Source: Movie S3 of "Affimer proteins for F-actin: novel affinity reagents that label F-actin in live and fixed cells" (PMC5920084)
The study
Affimers are small (about 100 amino acids) synthetic, non-antibody binding proteins. The authors took Affimers from a phage-display screen against F-actin (filamentous actin), and tested them as purified proteins, as eGFP fusions in live cells and as stains in fixed cells, alongside the existing actin probes Lifeact and F-tractin.

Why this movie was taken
It is one of a set of five live time-lapse movies, one per probe, of transfected B16 cells. The grey signal is the eGFP-tagged probe, the only channel shown. The supplement's list gives this movie as eGFP-Affimer 6; the main text numbers the movies differently and would make it eGFP-Affimer 24, so the probe is not fully certain. No drug treatment is described for this set. Zeiss 880 Airyscan confocal, single panel, one frame every 10 s, 30 frames, about 4 min 50 s. Clock at top left (min:s); scale bar at top right, 2 µm.

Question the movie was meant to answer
What structures does the probe label in a live cell, and how, if at all, do they change over about five minutes?

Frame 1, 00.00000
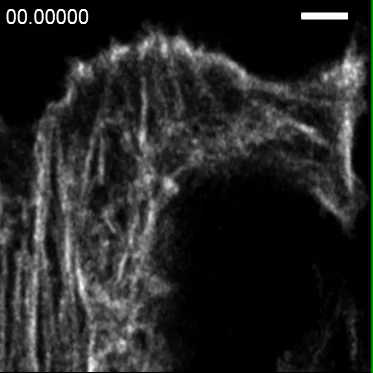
The system is the actin cytoskeleton of a B16 mouse melanoma cell, seen through an eGFP-tagged Affimer selected to bind F-actin (Affimer 6 or 24). In motile cells generally, actin polymerises at the membrane to push the edge outward, while behind it myosin II pulls on bundled filaments anchored at adhesions. Filaments turn over within seconds to minutes in the edge network and usually more slowly in bundles. A useful probe should mark both populations without freezing them, and five minutes at 10 s intervals should reveal that turnover. With no second actin marker, though, the signal shows only where the probe sits.

At the start, the probe already outlines several actin-like arrays. The convex free edge carries a bright, ragged rim with short spikes, as expected of a lamellipodium or small ruffles with microspikes. Long parallel bundles, probably stress fibres, run along one flank, and thinner bundles reach from the interior toward the rim. A smooth concave edge leads to a bright corner with its own thick bundle, which suggests tension between adhesion sites. A finer mesh fills the space between bundles. The large dark area could be a cell-free gap or a thicker, probe-poor region such as the nucleus; one frame cannot decide. Whether the edge is advancing is also still unknown.

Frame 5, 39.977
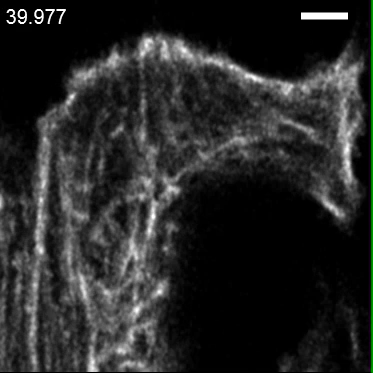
The actin system is remodelling at two speeds. The mesh between the bundles rearranges within 10 to 20 s, while the main flank bundles and the thick corner bundle keep their places throughout, as expected if crosslinked, anchored bundles turn over more slowly than loose network. The probe follows both, so it has not visibly frozen the actin.

The edge behaves differently along its length. On the convex part the spikes shorten, the crest draws back by about 0.2 µm, and most of the thin radial bundles behind it fade. Probably polymerisation there is now matched or outpaced by retrograde flow and disassembly, although ruffles dropping out of the focal plane could look similar. Meanwhile the neighbouring concave margin sharpens into a brighter, continuous line, and toward the corner it creeps outward by about 0.2 µm, so the cell is not withdrawing as a whole. A thin arc emerges stepwise from diffuse mesh along the border of the dark region, starting at a bright node. Myosin-driven compaction of existing filaments could explain this arc, but new assembly is equally possible. The dark region's identity remains open.

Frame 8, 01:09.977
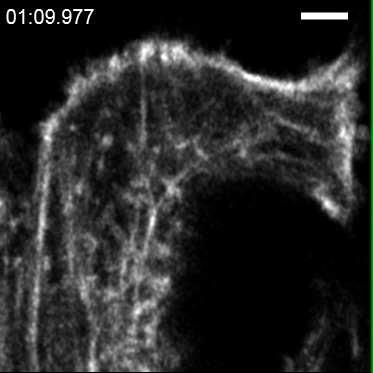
The arc bordering the dark region proves short-lived. Within 10 to 20 s its single line breaks into patches and several thin strands that fan toward the corner, while the bright node it grew from stays put. This weakens my idea of compaction into a lasting bundle: the filaments are probably being severed, unbundled or re-linked into a loose network, though a small focal shift could add to the effect.

Retraction of the convex crest and its flankward slope continues slowly, by a further 0.1 to 0.2 µm, yet the rim remains bright, the notched shoulder fills in and actin gathers at the shoulder itself, so filaments are probably still assembling at the membrane. The concave margin thickens into a brighter band reaching toward the corner, consistent with filaments accumulating under tension.

Behind the edge, the second flank bundle fades and frays, whereas the outer flank bundle, a short oblique bundle below the node and one thin radial bundle persist. Bundles therefore differ in stability.

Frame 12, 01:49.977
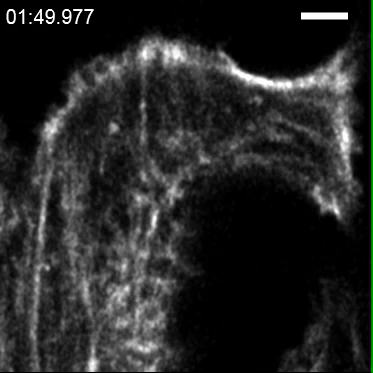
The retreat of the convex edge slows and becomes patchy. The crest dips until about 01:30 and then regains its earlier line, while the rim broadens on both slopes and the slope beside the concave margin moves out by about 0.25 µm. Branched assembly has probably regained the upper hand locally, though a ruffle lifting or settling could also widen the rim. The concave band brightens most at its crest end and curves more sharply, ending in a distinct step against the rim. This fits a tensed cable beside protruding membrane; in other cells myosin II minifilaments line such concave arcs, whose curvature reflects the balance of line and surface tension (PMC8391736). The probe reports neither myosin nor tension.

Bundles behind the edge weaken. The outer flank bundle keeps its position but thins and dims, most near the shoulder, the second flank bundle stays frayed, the short oblique bundle shortens from its inner end, and the corner bundle turns ragged. Unbundling or severing is possible. However, the flank bundles dim just as the edge cable is brightest, so a slow focal shift from basal bundles toward the edge could contribute.

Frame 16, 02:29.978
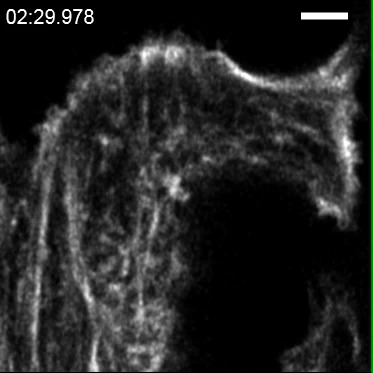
The second flank bundle reassembles, at least in appearance. A short compact segment strengthens at its bend by about 02:10, and over the next 20 s the loose strands toward the edge draw together with it into a nearly continuous, gently curved bundle. Lateral zippering of existing filaments, perhaps with myosin II pulling them taut, would explain this better than wholesale new growth, because the strands were already there; in other cells actomyosin arcs fuse side by side in this way (PMC4714978). But the deep part of the outer flank bundle gains contrast at the same time, so a focal return to the basal bundles probably adds to the effect. The outer bundle's end near the shoulder does not recover, so the change is not focus alone.

Nearby, bright patches of interior mesh disperse while a thin strand becomes clearer, and the node beside the dark region compacts and brightens as the strands fanning from it become patchier. The thin radial bundle fades. The crest slips back by only 0.1 to 0.2 µm, but the slope toward the flank withdraws by up to about 0.3 µm. The concave band dims strongly toward the corner, so its filaments are no longer accumulating along the whole band.

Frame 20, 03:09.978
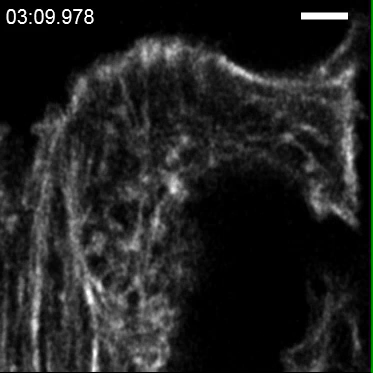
The second flank bundle tightens where it bends but also forks there, so the zippering I described was only partial. Its bend segment stays bright and compact, and by about 03:00 a short strand beside it brightens and angles into the mesh, forming a clear fork by 03:10. This could be mesh filaments being captured and aligned by crosslinkers, or the bundle peeling apart; gain beside a still-bright segment slightly favours capture. The outer flank bundle splits into several strands toward the shoulder while its deeper part brightens. Thin parallel strands also appear below the shoulder, and a new thin radial one behind the rim.

The concave band now dims along its whole length, as the deep bundles peak, so focus may contribute again. The short oblique bundle nevertheless fades as the nearby mesh opens around rounded, probe-poor gaps about half a micrometre wide, perhaps simple voids or organelles excluding actin.

The crest barely moves, but the corner's outer tip extends by several tenths of a micrometre as its broad fan resolves into two thin strands. The corner bundle narrows and curved strands sharpen toward its base, so filaments are probably being redistributed along new tension lines.

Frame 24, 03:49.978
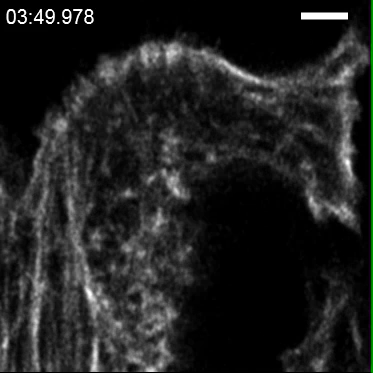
The rim between crest and shoulder loosens into separate patches and does not advance as a whole. One patch beside the crest pushes out by 0.2 to 0.4 µm around 03:30 and has slipped back by 03:50, while most of the slope withdraws by a further 0.2 to 0.3 µm and its rim becomes broader but dimmer. Protrusion is therefore brief and local, with loss prevailing on average. The crest, with its short microspikes, also dips by 0.1 to 0.2 µm. The notch at the shoulder narrows, and a compact accumulation appears at the shoulder by about 03:40. The concave band loses its sharp step and merges smoothly into the rim, while a fainter parallel strand gathers behind it. At the corner, signal fills between the two thin strands, perhaps a small veil or ruffle spreading there.

The fork weakens my capture interpretation: its side strand lengthens into the mesh until about 03:40, then breaks into patches, while the bundle's bend segment persists. The thin strands below the node also break into spots, and a faint arc returns along the dark region's border. The interior network therefore keeps recycling while the main bundles hold.

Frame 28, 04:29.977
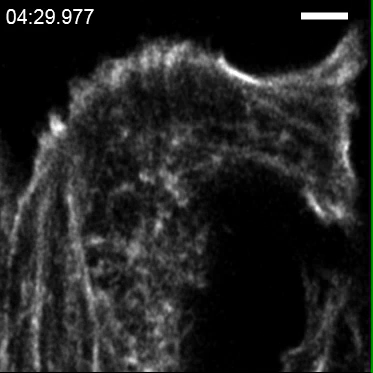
Actin along the convex edge merges from separate patches into a nearly continuous, radially striated band, brightening without a general advance. Only the middle of the slope moves out, by about 0.2 to 0.3 µm; the rest of the slope and the crest stay within about 0.15 µm. Filaments are probably accumulating or being retained at the rim faster than they push it. Such striations are typical of microspikes or small ruffles. The compact shoulder spot brightens sharply from about 04:00 to 04:20, and the notch beside it reopens, perhaps because the membrane is anchored there.

The concave band's smooth merger with the rim was also temporary. By 04:20 to 04:30 it is shorter, brighter and stepped again, suggesting renewed filament compaction. Below the shoulder, a continuous strand gathers along the flank margin as the neighbouring outer bundle dims, so filaments may be shifting between them. The second flank bundle loses its bright bend but keeps its course. This repeats the earlier pattern of edge brightening while deep bundles dim, so a slow focal shift may again exaggerate it.

A strand below the node strengthens, then fragments by 04:30, while the arc bordering the dark region re-forms. The probe still follows rapid turnover late in the recording.

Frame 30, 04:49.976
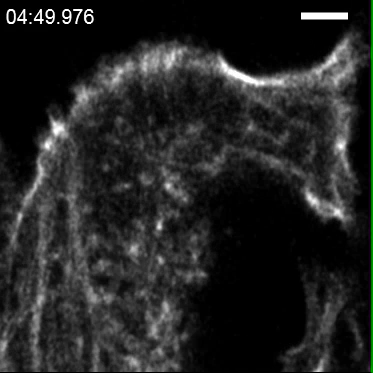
The actin system ends the recording still remodelling, with cortical cables consolidating as an interior bundle loosens. The concave band stays bright and extends toward the corner, while the two bright pieces at the corner's base join into one band. The arc along the dark region also sharpens, fading at 04:40 before re-forming with a kink by 04:50. Crosslinking and myosin pulling could align filaments this way.

The second flank bundle opens into parallel strands at 04:40, then dims and frays, so even its course is now less distinct. Local unbundling is possible, but the flank margin and edge cables sharpen at the same time, which a focal shift away from the basal bundles would also produce.

The slope beside the shoulder slips back by 0.2 to 0.3 µm and the crest by 0.1 to 0.2 µm, while the shoulder spot becomes spiky and gains a neighbour.

The dark region is as signal-poor as the exterior and seems to open onto it below the corner, favouring a cell-free gap. Over five minutes, the probe labels edge, bundles and mesh while they remodel; without a control, subtle perturbation cannot be excluded.

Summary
This B16 actin system combines a fast edge network and mesh with slower bundles, probably through branched assembly at the membrane and through crosslinking and myosin pulling behind it. The convex crest drew back by 0.2 to 0.4 µm until about 01:30, roughly held until 03:20, then slipped further, ending about 0.3 to 0.6 µm behind its start. The slope toward the flank ended 0.5 to 0.9 µm behind in most places, despite brief local pushes. Meanwhile the concave margin near the corner crept outward by about 0.6 µm and the corner's tip extended, so the edge changed shape without simply retracting. The rim changed from separate patches with spikes into a broad, striated band. The concave band brightened until about 01:30, dimmed and merged smoothly with the rim by 03:50, and was bright and stepped again at 04:50. Flank bundles outlasted the mesh, fading near 01:30, strongest near 03:00 and fading again by 04:50. Most thin interior bundles present at 00:00 were lost, leaving patches and spots. The arc beside the dark region repeatedly broke and re-formed.

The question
The movie answers this partly. The probe labels a spiky convex rim, probable stress fibres, concave edge cables, corner bundles and fine interior mesh (00:00, 02:30). All change over five minutes: mesh within 10 to 20 s, rim and cables over tens of seconds, and main bundles more slowly. So the probe does not visibly freeze these structures. One limit is focus: edge cables brighten whenever the deep flank bundles fade, and the reverse, which a slow focal drift would produce; brightness cycles are weaker evidence than changes of position or lasting losses. Another is coverage. In the paper's separate movie of Affimer 6 with mCherry-actin (PMA-stimulated), a concave cable carries both labels but the broad, thin protruding sheet carries actin with almost no Affimer. If this probe is Affimer 6, it may under-report lamellipodial actin, and the bright rim here may be mostly microspikes, ruffles or cortex. The probe's identity remains uncertain. Unlabelled cells would be the best test of normal turnover, since Lifeact can itself alter stress fibres (PMC6397297) and F-tractin can bundle actin (PMC11809415).

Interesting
First, the interior mesh spreads by roughly 0.5 to 1.5 µm into the dark region, while signal strengthens on the opposite side (00:00 versus 04:50). This could be cell margins closing a gap. The region is as empty as the exterior, whereas the sampled cell interior in the Lifeact movie keeps visible signal, so I favour a gap, with moderate confidence. A membrane dye with z-stacks would decide.

Second, the concave band gains, loses and regains its sharp, stepped form. In other cells such arcs are contractile and their curvature reflects line against surface tension (PMC8391736), so contraction and relaxation of a cortical cable is possible. The change of form is clear, but focal drift could explain much of the brightness cycle, and there are too few cycles to claim a rhythm. Z-stacks with myosin light chain, blebbistatin and laser cutting would test it.

Third, the interior shifts from linear bundles to spots. The thin bundles stay missing near 03:00, when the flank bundles are sharpest, so focus alone is unlikely. It could mean local loss of tension or adhesion, or stress from light or from the probe. I am confident of the shift, not the cause. Paxillin co-imaging, z-stacks, and varied light dose and probe level would separate these.

